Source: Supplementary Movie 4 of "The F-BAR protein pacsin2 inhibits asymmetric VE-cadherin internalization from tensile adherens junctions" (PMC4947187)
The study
The authors film and stain monolayers of cultured human endothelial cells, mainly primary umbilical vein cells (HUVECs), to study pacsin2, a protein that binds curved membranes, at cell-cell junctions. They focus on focal adherens junctions (FAJs): VE-cadherin junctions attached to radial, pulling actin bundles and oriented perpendicular to the cell border.

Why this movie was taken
A junction is made by two cells, and a single label cannot tell which cell a signal belongs to. HUVECs expressing pacsin2-GFP were therefore mixed with HUVECs expressing pacsin2-mCherry (both lentiviral). Here a GFP cell (left) borders an mCherry cell (right). Panels from left to right: pacsin2-GFP (grey), pacsin2-mCherry (grey), merge (GFP green, mCherry red). No separate junction marker is shown and no drug treatment is mentioned. Widefield, 63x/1.4 oil objective, one frame every 30 s; printed clock 00:00 to 18:30 (min:s). No scale is given.

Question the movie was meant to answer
How is the pacsin2 of each of the two neighbouring cells distributed where the cells meet, and how does this change over time?

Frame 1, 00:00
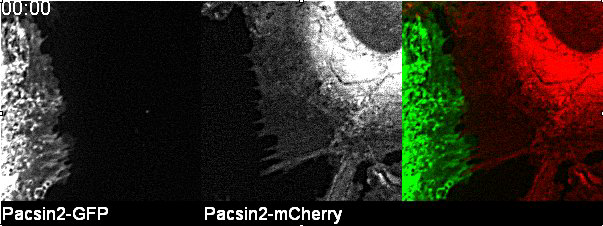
Two endothelial cells meet here, each pulling on the other through VE-cadherin. At focal adherens junctions, radial actomyosin bundles draw the contact into fingers perpendicular to the border, bending the plasma membrane strongly. Pacsin2 dimerises into a curved F-BAR module that binds such membrane, and is also known from caveolae and endocytic tubules. Because each cell carries its own tag, the movie can show whether pacsin2 gathers on both sides of a junction or only in one cell, and whether that changes as the contact remodels.

At the start, the border is already serrated: the mCherry cell ends in tapered points, many of which meet short GFP fingers end to end, with small openings between the pairs, most marked low on the border. This suggests a contact under tension, though neither actin nor VE-cadherin is labelled. Below these fingers, the mCherry cell's margin is drawn into thin strands beside an area without signal, perhaps a gap or an unlabelled cell.

Most pacsin2-mCherry is cytoplasmic, strongest in the thick region around the nucleus, which largely excludes it, and weak in the thin lamella. At the border only the lowest strands stand out, at about twice the lamella's signal, which could reflect thickness as much as membrane binding. The GFP cell shows a coarse network, some ring-like, probably vesicle-associated, and faint streaks along its fingers.

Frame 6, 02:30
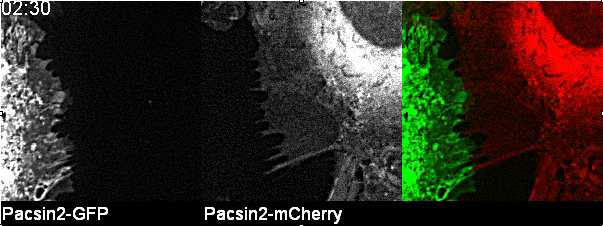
The border is being reworked from both sides within minutes, and pacsin2 gathers most clearly in the GFP cell. Midway along the contact, the GFP cell pushes out a rounded lobe within the first 30 s. A thin, faint sheet spreads beyond its pacsin2-rich base and over or under the mCherry lamella, then shrinks back by 02:30. This resembles a brief lamellipodium, probably driven by Arp2/3 actin, testing the neighbour. A second thin sheet spreads from the GFP cell's lower edge and is still out at 02:30. Around the first lobe, the openings between paired fingers become deeper and rounder, as expected if local pulling alternates with protrusion.

Pacsin2-GFP also sharpens into streaks along the lower fingers, including a line leading toward the mCherry cell's strand, while the small rings at their base give way to one larger ring, perhaps a vacuole or macropinosome. The mCherry cell's upper fingers show no comparable enrichment. Its lower strands draw together into one straight strand, probably under tension, that stays about twice as bright as the lamella, so the mCherry side is not simply empty of pacsin2. Farther back, its curled membrane fold brightens, then breaks up into small spots, suggesting a ruffle collapsing, perhaps with uptake.

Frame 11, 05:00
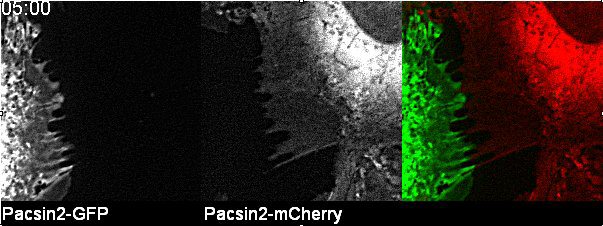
The contact is being pulled harder than before, and pacsin2 still gathers most visibly on the GFP side. In the GFP cell's lower half, shallow notches become deep, narrow clefts between slender fingers, and pacsin2-GFP lies along the fingers as streaks perpendicular to the border. This fits actomyosin pulling, with pacsin2 binding the bent membrane. The mCherry cell's fingers also lengthen as its cell body shifts steadily along and away from the border, while the GFP cell's interior hardly moves, so the mCherry cell is probably a main puller. Most of its fingers stay near the lamella's level; the long strand thins and fades but remains nearly twice as bright, so a lack of pacsin2 on that side cannot be claimed for every finger.

Farther up, the two cells ruffle in turn: pacsin2-mCherry flares in the upper patch at 03:30–04:00, then pacsin2-GFP outlines a loop at the GFP corner at 04:30. The loop is gone by 05:00, leaving a retracted edge with a thin strand beside a larger unlabelled space, possibly a gap.

At the bottom, the large pacsin2-GFP ring loses its bright rim after 03:30, as the thin lobe spreads further nearby, but an irregular dark space remains. It is as dark as the area outside the cells, so it may be a hole through the sheet or a large vacuole, from which pacsin2 has largely left.

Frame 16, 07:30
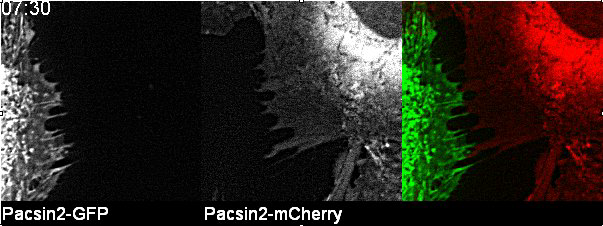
The contact is opening into a row of widening holes crossed by paired fingers, and pacsin2 still marks the GFP side most, though not only that side. Midway along the border the openings between the cells have grown by about two-thirds in area since 05:00, as the GFP cell's clefts widen into rounded bays facing notches in the mCherry cell. Many fingers meet end to end, as expected where adhesions hold while membrane between them retracts and the mCherry cell body keeps moving off. Pacsin2-GFP streaks run along the fingers and back into the cell, perhaps as curved or tubular membrane being drawn inward. Most mCherry fingers stay weakly labelled, but the tip of the lowest finger flares to about four times the lamella at 06:30–07:00 and dims by 07:30, probably a brief fold or ruffle where it meets the GFP cell.

At the bottom, the GFP cell's thin lobe persists until about 06:30, then withdraws by 07:30, leaving a sharp pacsin2-rich spike. Opposite it, the mCherry cell's lowest finger and strand separate and the strand fades, probably under continued tension.

Protrusion continues above: a GFP sheet forms and recedes, while the upper mCherry patch flattens into a smooth lamella. Bright pacsin2-mCherry folds appear in the lower cell area by 07:00, away from this border.

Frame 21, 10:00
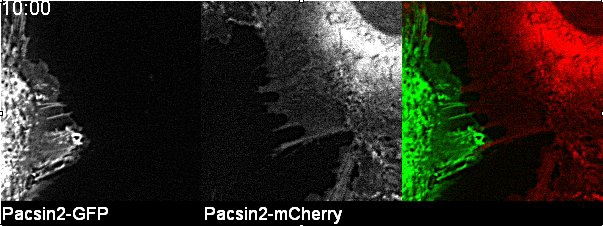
The GFP cell has switched from retracting to closing the gaps. Thin sheets fill the bays between its fingers, first low on the border from about 08:30, then midway along it, and a rounded lobe grows above by 10:00. Between 09:00 and 10:00 the openings midway along the border lose about a quarter of their area, reversing the widening seen until then. This looks like lamellipodial repair, probably driven by Arp2/3 actin; in other HUVEC work such junctional lamellipodia overlap the neighbour and form new VE-cadherin adhesions (PMC7815704). The sheets carry little pacsin2, but the pacsin2-GFP streaks persist inside them, so pacsin2 seems to mark the older, bent membrane more than the advancing edge.

Low down, the spike and the finger above it become bridged at their tips, enclosing a slit outlined by pacsin2. Several rings appear nearby by 09:30, and one very bright ring remains at the protruding tip by 10:00, facing the mCherry cell's strand. It could be a shrinking hole between joined folds or a forming macropinosome.

The mCherry cell answers at the same place: its lowest fingertip flares again at 08:30, to more than five times the lamella, and the new GFP sheet overlaps it by 09:00. The flare then fades as the lowest fingers merge into one thin strand, still about twice the lamella. The separate upper mCherry patch ruffles again, with bright pacsin2 along its edge, while the folds in the lower mCherry area break up.

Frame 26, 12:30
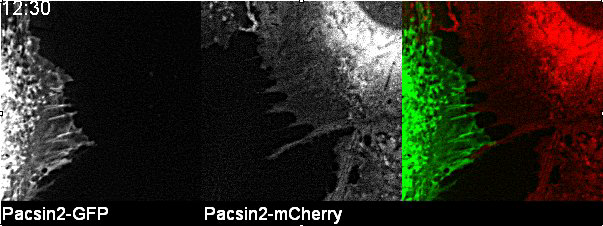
The GFP cell's protrusion has peaked and its edge is just beginning to be drawn back into points. Its upper lobe spreads by 10:30 as a thin sheet poor in pacsin2 at its edge and reaches the mCherry cell's margin, which narrows the gap there. Pacsin2-GFP then appears along the rim, forms a bright arc at 11:30 and breaks into spots at 12:00. The rim is probably folding back as a ruffle, creating curved membrane that pacsin2 binds, so pacsin2 can mark a leading edge when it folds rather than while it advances. By 12:30 the lobe has lost its smooth outline and become pointed, but it has given up very little area.

Lower down, the bright ring breaks into irregular fragments within 30 s, suiting a membrane fold or macropinosome, and the slit narrows to a small hole. The filled-in sheet remains, its edge scalloped again and crossed by pacsin2-GFP streaks ending at points near the mCherry fingers, consistent with adhesions resuming pull.

The mCherry cell's upper fingers stay dim, and its single long strand, which now overlaps the lowest GFP tip, remains about twice as bright as the lamella without further flares. Bright pacsin2-mCherry ruffles meanwhile flare repeatedly in the upper patch and beside it.

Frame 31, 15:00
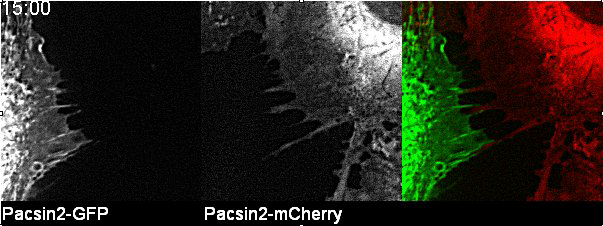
The contact is back under pull, and the gaps are reopening: the openings midway along the border double in area between 12:30 and 15:00. The GFP cell's edge draws back there to short points, while the mCherry cell body keeps moving off and its fingers become longer and more slender, with deeper bays between them. Many of these fingers still point at GFP spikes, and some tips overlap them; the lowest strand thins but keeps its line to the GFP tip, as expected if adhesions hold while the free membrane retracts. Pacsin2-GFP remains in streaks behind those points. The stretched mCherry fingers carry no flares now, and only the thin strand stays clearly brighter than the lamella, so stretching alone does not produce a strong new pacsin2 signal there.

At the GFP cell's upper corner, a new pacsin2-rich arc appears by 14:00 and brightens by 14:30–15:00, again suggesting an edge folding back. Lower down, small holes give way to one ring at 13:30 that enlarges by 14:00–14:30 and then persists, perhaps a macropinosome or a lasting membrane fold.

The upper mCherry ruffle collapses by 13:00, and the patch then spreads with little edge enrichment. Deeper in the mCherry cell, a slender pacsin2-free line lengthens and bends, probably a mitochondrion excluding the cytoplasmic protein.

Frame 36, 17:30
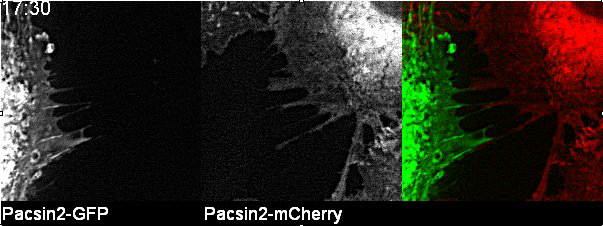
Pulling still dominates, and the two cells stay joined mainly through stretched fingers. The GFP cell's edge draws back midway along the border, leaving longer, thinner fingers and a bay that deepens sharply by 17:30 above its lower tip. That tip hardly retreats and stays in line with the mCherry strand, suggesting a holding adhesion. Near it, a bridge between two points encloses a small hole by 17:30. Pacsin2-GFP still streaks along these fingers and into their bases. The opposing mCherry fingers thin further and have no such broad streaks behind them; their lowest strand still stands out, as a bare thread with no lamella around it, and without a new flare.

The upper GFP corner repeats its ruffle cycle: the arc fades by 15:30, a thin pacsin2-poor lobe spreads by 16:00, an arc returns at 17:00, and bright, compact patches replace it by 17:30. This supports recruitment as membrane folds back, perhaps with uptake.

The lower GFP ring persists and shifts slightly inward, so a macropinosome or vacuole now seems likelier than a surface fold.

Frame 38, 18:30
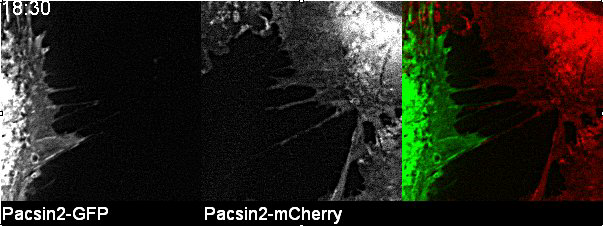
The contact ends the movie stretched but not separated, with the clearest pacsin2 streaks still on the GFP side. The openings midway along the border are now more than twice as large as before the GFP sheets refilled them. The GFP cell's edge keeps retracting while its middle finger tip and a faint filament below reach farther toward the mCherry cell, so adhesions are probably holding while the mCherry cell body, which has moved steadily along and away from the border, draws the tips with it. The mCherry cell's fingers and lowest strand thin and straighten, and a broad finger narrows to points, without new pacsin2 flares.

The GFP cell's upper corner loses most of its bright patches within a minute, shrinking to short spikes as the upper mCherry patch throws up pacsin2-rich folds. Pacsin2 with either tag can therefore gather in ruffles, so the asymmetry concerns the streaks behind the fingers. In other HUVEC work, pacsin2 gathers at the rear of asymmetric junctions in the follower cell that is being pulled (PMC8110786); the GFP cell would fit that role here, though force is not measured. This is one pair with unequal expression and no VE-cadherin label; swapped tags and a junction marker would test it. The lower GFP ring persists, favouring an internal vesicle.

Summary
Two endothelial cells stay joined, probably through adhesions, while their actomyosin probably pulls the contact apart and protrusion briefly refills the gaps. The mCherry cell body moves steadily along and away from the border throughout, whereas the GFP cell's interior hardly shifts. Pacsin2, an F-BAR protein, binds the curved membrane this creates. At 00:00 the border is already serrated, with fingers meeting end to end. By 05:00 the GFP cell has deep clefts between fingers lined by pacsin2-GFP streaks, and the openings widen until 09:00. From about 08:30 to 10:30 the GFP cell spreads thin, pacsin2-poor sheets into them, probably by Arp2/3-driven actin, while the older streaks persist. An upper lobe then folds back, and pacsin2 outlines its rim at 11:30. Gaps reopen from about 12:30 and by 18:30 exceed twice their earlier maximum, crossed by long tethers aligned between the cells, which suggests that adhesions hold under load. Most mCherry fingers stretch with little pacsin2, but the lowest strand stays about twice as bright as the lamella for most of the movie and its tip flares at 06:30–07:00 and 08:30. Actin, force and VE-cadherin are inferred, not labelled.

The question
Pacsin2 is distributed unequally. The GFP cell concentrates it in streaks along many fingers and their bases, perpendicular to the border, whereas most opposing mCherry fingers stay near lamella level. This holds through retraction, refilling and renewed stretching (05:00, 10:00, 15:00, 18:30), and the difference never clearly reverses. It is not absolute: the lowest mCherry strand is relatively about as bright as the GFP streaks, though in a taut thread this may be thickness, and its tip flares are brief. In other HUVEC work pacsin2 gathers at the rear of asymmetric junctions in the follower cell (PMC8110786); the GFP cell, left behind by a departing neighbour, fits that role. The movie answers partly: there is no junction marker to show that every finger is an FAJ, the weak, noisy mCherry lamella could hide modest enrichment, and one pair without swapped tags cannot establish generality or cause.

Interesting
1. Pacsin2 marks GFP lobes as they fold back (11:30, 17:00–17:30) but is sparse while they spread (10:30, 16:00). It may sense ruffle curvature or assist uptake. The timing is fairly sure, but thickness could brighten folds. Test with a membrane reference dye, TIRF and curvature-binding mutants.

2. A small pacsin2-lined ring near the lower GFP tip appears at 13:30, enlarges by 14:00–14:30 and persists to 18:30. An earlier large ring there loses its bright rim after 03:30, although a dark space lingers for minutes. The later ring could be a macropinosome that pacsin2 stays on, or a vacuole; I am moderately sure it is internal. Test with fluid-phase dextran, Rab5 and three-dimensional imaging.

3. The lowest mCherry fingertip flares with pacsin2 at 08:30, just before the GFP sheet reaches over it at 09:00. The order is clear; a link is a guess, since an earlier flare at 06:30 preceded no sheet. Test with VE-cadherin and actin labels, more contacts, and Arp2/3 inhibition.

